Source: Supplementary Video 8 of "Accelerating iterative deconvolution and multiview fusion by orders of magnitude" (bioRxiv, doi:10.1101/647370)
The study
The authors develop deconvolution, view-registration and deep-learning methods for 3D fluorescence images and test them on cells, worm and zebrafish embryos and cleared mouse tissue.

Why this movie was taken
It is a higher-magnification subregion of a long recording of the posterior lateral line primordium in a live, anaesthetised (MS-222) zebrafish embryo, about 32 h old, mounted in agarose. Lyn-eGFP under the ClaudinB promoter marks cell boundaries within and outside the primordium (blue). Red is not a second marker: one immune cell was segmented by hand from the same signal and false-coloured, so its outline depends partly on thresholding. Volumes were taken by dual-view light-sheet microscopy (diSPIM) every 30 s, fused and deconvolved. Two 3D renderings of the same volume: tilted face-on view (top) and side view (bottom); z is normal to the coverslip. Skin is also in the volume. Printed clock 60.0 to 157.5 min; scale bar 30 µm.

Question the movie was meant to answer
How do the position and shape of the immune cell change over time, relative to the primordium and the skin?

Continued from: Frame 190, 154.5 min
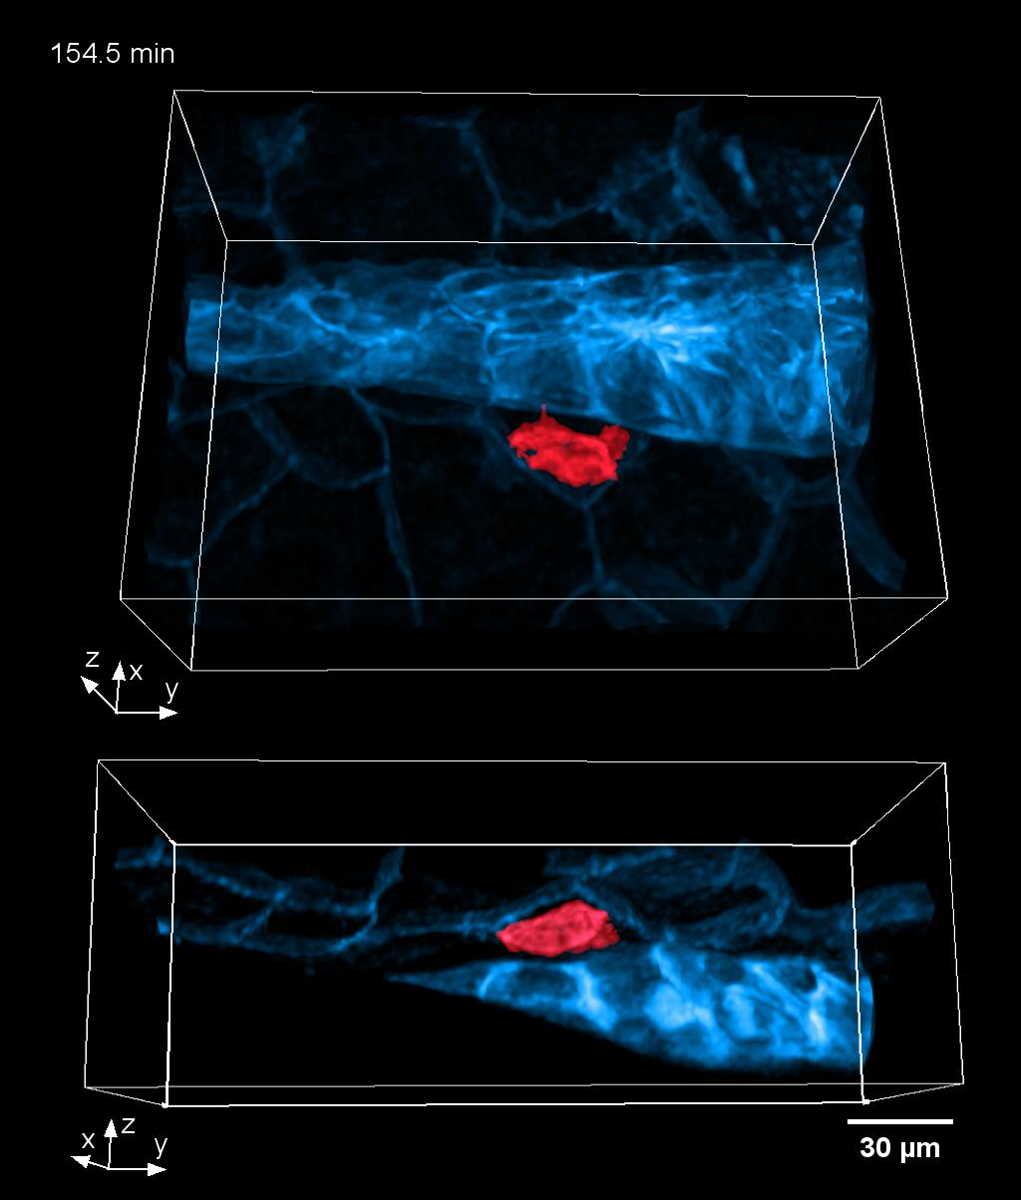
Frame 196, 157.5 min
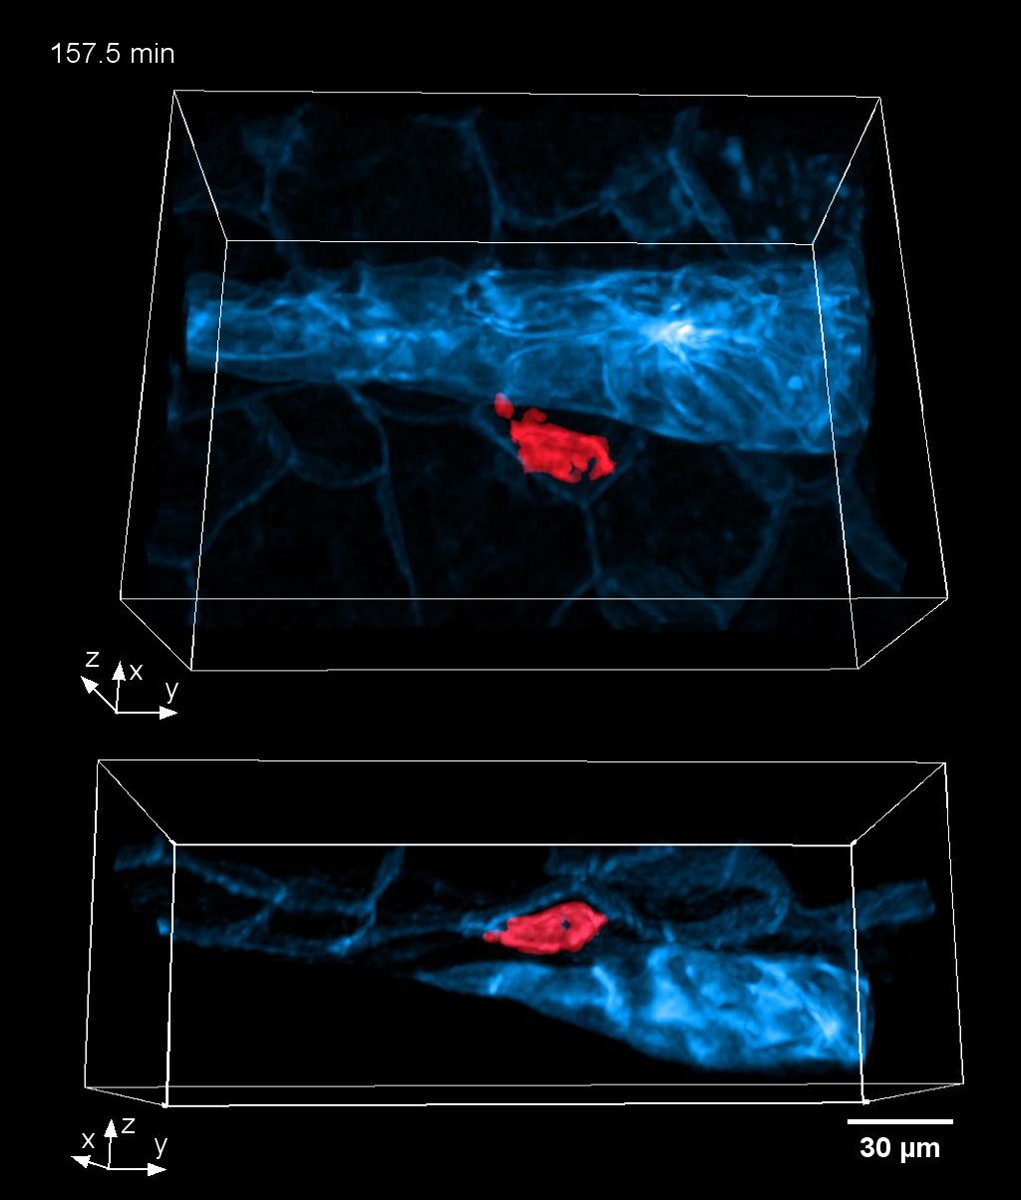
The immune cell again swaps protrusions, with only a small further step rearward. Its spike toward the primordium is withdrawn by 155 min. From 156.5 min a small knob reaches about 7 µm rearward to the primordium's flank; at 157 min a thin neck joins it to the body, so its detached look at 157.5 min is probably a thresholding gap rather than shedding. The front prong shrinks over the same minute, consistent with actin-driven protrusion shifting from front to rear. A broad flap and straight ridge at 156 min appear only once and may include skin membrane in the segmentation. The body stays in its pocket beneath the skin, above the primordium. Small steps have added up, however: since 60 min its centre has moved some 55 µm rearward past the skin by the printed bar, opposite to the primordium, so the cell has crawled slowly or been displaced as well as probed.

The primordium advances about 6 µm (2 µm/min). The trailing rosette's broad fan tightens into a compact star with membranes radiating from it, suggesting that apical contacts are re-consolidating. The recording ends without visible neuromast deposition.

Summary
The primordium is a mechanically coupled epithelium migrating beneath the skin. In other work, Cxcl12a/Cxcr4b signalling drives its movement and FGF signalling organises its rosettes. From 60 min its tip and membrane-rich foci advanced together past nearly fixed skin boundaries, at roughly 2 to 2.6 µm/min early and slightly less after 131 min by the printed bar. That bar probably overstates lengths: in the authors' overview recording of the same embryo these structures measure about 2.2 times smaller, which gives about 0.9 µm/min, near the published 0.8 µm/min (PMC7688310). The tip left the volume by 80.5 min, and thinner trailing tissue followed the thick body. Apical foci were repeatedly remodelled, but no neuromast was seen to be deposited. A rounded flank cell divided at 71 to 73.5 min; its daughters appeared to rejoin the flank by about 78 and 97 min.

The immune cell alternately extended and retracted protrusions while its body shifted about 55 µm rearward past the skin over 97.5 min by the printed bar (0.6 µm/min; about 25 µm and 0.25 µm/min on the overview's scale). Small shifts occurred throughout; the largest steps came with rear extension at 93 to 99.5 min and front retraction at 109.5 to 118.5 min, consistent with slow, stepwise crawling.

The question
The movie answers this partly. Position and shape are clear; contact and cause are not. Lengths here follow the printed bar. At 60 min the ragged cell (36 µm) lies ahead of and beside the primordium's tip. By 80.5 min it lies beside the passing body, elongated (46 µm), and has begun to rise; most of the rise is over by 89 min. At 99.5 min it has a rear lobe at the flank and sits about 15 µm higher, close under the skin. It is longest, about 65 µm and bipolar, near 109.5 min. At 131 min its low rear overlaps the trailing rosette in side view. At 157.5 min it is compact (34 µm), beneath arched skin, with a gap below it. It therefore moved rearward relative to both skin and primordium. Fine prongs and holes are limited by thresholding.

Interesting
The immune cell's net travel opposes the primordium's. This argues against drag and could reflect patrolling, attraction to trailing tissue or displacement by the bulky body. In older zebrafish, macrophages have been seen crawling along the lateral line (PMC9285731), but this cell's identity is unmarked. I am confident of the displacement, but not of its cause. Tracking many macrophage- or neutrophil-labelled cells, with and without a primordium (for example after ablation), would test this.

The immune cell rises as the primordium arrives and becomes compact as thinner tissue passes, suggesting that confinement shapes it. Confidence is moderate for the timing and low for causation, since the cell stays high afterwards. Actin and myosin reporters with a separate primordium label could separate crowding from contraction.

The dividing flank cell lags and its daughters return at different times, as if mitosis temporarily removes traction. Division is clear and primordium origin likely, since the cell began within the flank; reintegration is likely but seen only in projection. Photoconverting single primordium cells, with nuclear and adhesion reporters, would test this.

